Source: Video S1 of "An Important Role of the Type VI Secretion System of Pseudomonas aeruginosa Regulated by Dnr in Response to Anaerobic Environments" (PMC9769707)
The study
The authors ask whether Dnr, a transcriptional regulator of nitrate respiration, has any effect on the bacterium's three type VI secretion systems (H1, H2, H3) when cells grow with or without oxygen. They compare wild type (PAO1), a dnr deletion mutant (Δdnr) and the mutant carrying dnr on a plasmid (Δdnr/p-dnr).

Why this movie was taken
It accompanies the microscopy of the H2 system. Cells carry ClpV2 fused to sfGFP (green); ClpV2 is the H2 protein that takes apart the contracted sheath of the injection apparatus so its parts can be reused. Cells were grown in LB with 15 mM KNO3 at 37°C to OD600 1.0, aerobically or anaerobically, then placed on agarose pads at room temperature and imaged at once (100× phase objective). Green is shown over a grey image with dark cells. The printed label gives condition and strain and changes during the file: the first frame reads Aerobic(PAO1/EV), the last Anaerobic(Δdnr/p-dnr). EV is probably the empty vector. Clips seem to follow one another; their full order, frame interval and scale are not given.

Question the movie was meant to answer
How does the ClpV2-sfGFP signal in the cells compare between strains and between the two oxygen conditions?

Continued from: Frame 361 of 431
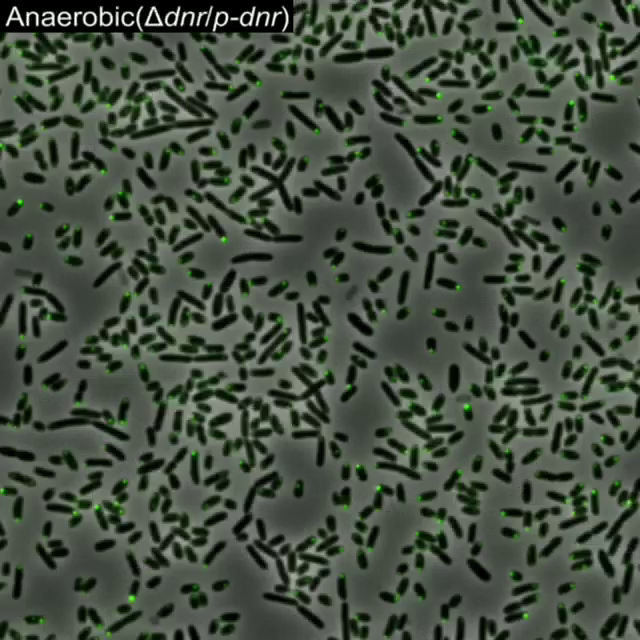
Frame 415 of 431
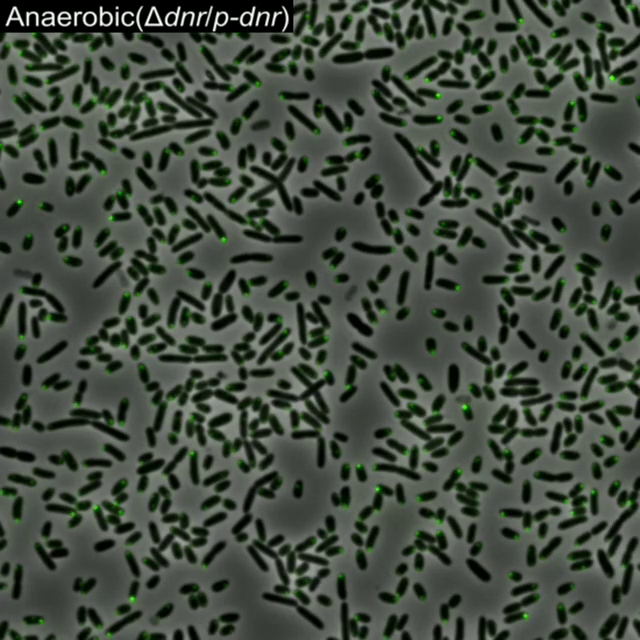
The anaerobic complemented cells hold their ClpV2-sfGFP in the same clusters. Polar foci stay with the same rods, including a crowded group where several bright poles meet, and I see no cycle of focus formation and dispersal. Stable clustering is therefore shared by all three anaerobic strains, so restoring dnr does not visibly change how ClpV2 behaves, and any effect more likely lies in its abundance.

The haze between cells fades steadily, probably through bleaching, but the foci do the opposite at first. Most grow brighter, by about a sixth, over the first part of the clip, and dim poles that were hard to see resolve into foci; only later do they begin to fall back. So many cells changing together is not firing, which should be out of step from cell to cell. It could be sfGFP maturing as air reaches cells grown without oxygen, which GFP needs to become fluorescent (PMC10623331), or simply clearer detail and less haze after the start of the clip. Either way, the first view undercounts foci in this strain.

The rods lengthen by roughly 4%, with little change in width, so they are growing on the pad. The pale ghosts were there already and no intact rod clearly joins them, so close contact among rods with ClpV2 foci brings no visible killing of kin.

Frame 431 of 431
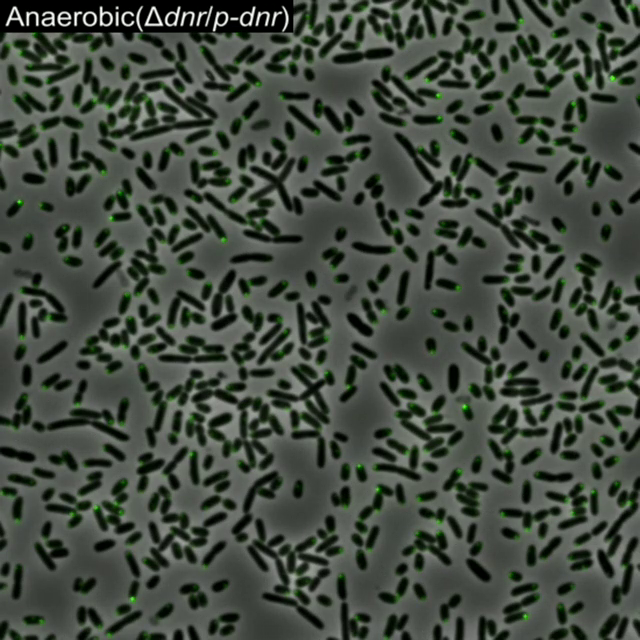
The anaerobic complemented cells now dim: haze and foci both fade, the typical focus by about a tenth, which fits continued bleaching. Rods with ClpV2-sfGFP foci keep them at the same poles, rods without foci gain none that I can follow, and no cell clearly divides or lyses. Foci that persist while the haze around them fades look like dense, lasting ClpV2 clusters. The clip still gives no clear evidence of sheath firing and disassembly.

Across the six populations, visible ClpV2 clusters are common only after growth without oxygen. At one display threshold, about 40–47% of well-separated wild-type rods carry a focus, 13–19% without dnr, and 33–52% with the plasmid; bright foci drop more steeply, from about a quarter of rods to 3–4%, and partly recover. The simplest reading is that Dnr raises H2 abundance during nitrate respiration but is not the only control, since the mutant keeps some foci. Whether Dnr acts on H2 genes directly or through denitrification and nitrite stress cannot be seen here. The figures come from one field per strain at unknown display matching, and sfGFP's need for oxygen could distort the aerobic-anaerobic comparison.

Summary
In *P. aeruginosa*, H2 machines use a contractile sheath to drive a toxin-loaded tube outward. ClpV2 then dismantles the spent sheath, so ClpV2-sfGFP reports both ClpV2 abundance and where it gathers.

The movie samples six separate populations. Wild type grown with oxygen shows no clear foci (frames 1–72), whereas wild type grown anaerobically carries many, mostly at or near poles (74–143). Aerobic Δdnr is almost dark, with a few faint spots (146–215). Anaerobic Δdnr keeps foci in a minority of cells, mostly dim (217–287), and one rod abruptly loses its contents at frame 277. The complemented mutant is nearly dark with oxygen (289–358) and has widespread foci without it (361–431).

Within each anaerobic clip, foci hold their places, with none seen to disperse. Wild-type foci dim late, probably through bleaching; Δdnr foci barely change; complemented foci brighten before they fade. Rods in these clips lengthen by a few percent at most, while aerobic rods do not grow measurably. The cells thus show a state set during growth, with no clear firing cycles. Probably, Dnr raises ClpV2 abundance during nitrate respiration, directly or through metabolism, alongside other controls.

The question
The movie answers this in good part. The oxygen contrast is clear: ClpV2-sfGFP foci are common in anaerobic wild type (frames 74, 129) and nearly absent from aerobic cells of all three strains (1, 146, 343). The strain contrast appears only without oxygen. At one display threshold, 39–47% of well-separated wild-type rods carry a focus, 13–19% of Δdnr rods and 33–52% of complemented rods. Bright foci fall from about 25% to 3–4% of rods and recover to 13–21%.

The true size of Dnr's effect is uncertain. Each condition shows one field, cell densities differ, display matching is unknown, the complemented field has extra haze, and sfGFP needs oxygen to mature. The movie supports a difference in ClpV2 signal, not a measured difference in firing.

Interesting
1. ClpV2 clusters persist at poles in all three anaerobic strains. They could be slowly dismantled sheaths, fusion aggregates, or ClpV2 held at the pole without any machine, as one *Burkholderia* ClpV is (PMC6394029). Persistence within the clips is certain; its cause is not. Photobleaching recovery, a labelled H2 sheath, and sheath or baseplate deletions could separate these, with known frame intervals.

2. Anaerobic Δdnr contains broad, pale cells and ghosts, and one rod becomes a ghost within a single frame (277). In aerobic Δdnr a dense body also loses darkness in one step (208), perhaps another lysis. Blocked denitrification may cause nitrite or energy stress that weakens envelopes, but a strain effect is only tentative. Nitric oxide balance matters for H2 in other work: losing the nitric oxide reductase raised nitric oxide and lowered H2 expression, and a scavenger restored it (PMC12757424). Counting membrane-permeable cells, with nitrite and nitric oxide measured, would test both ideas.

3. Complemented anaerobic foci brighten together by about a sixth over the first third of their clip (361–389). This could be sfGFP maturing in air or clearer imaging after the clip begins. If it is maturation, anaerobic ClpV2 is underestimated at first. An oxygen-independent tag, or timed air exposure before imaging, would tell. Focus carriage is uneven between neighbours but is not lower in long cells; the shortest carry foci least often.

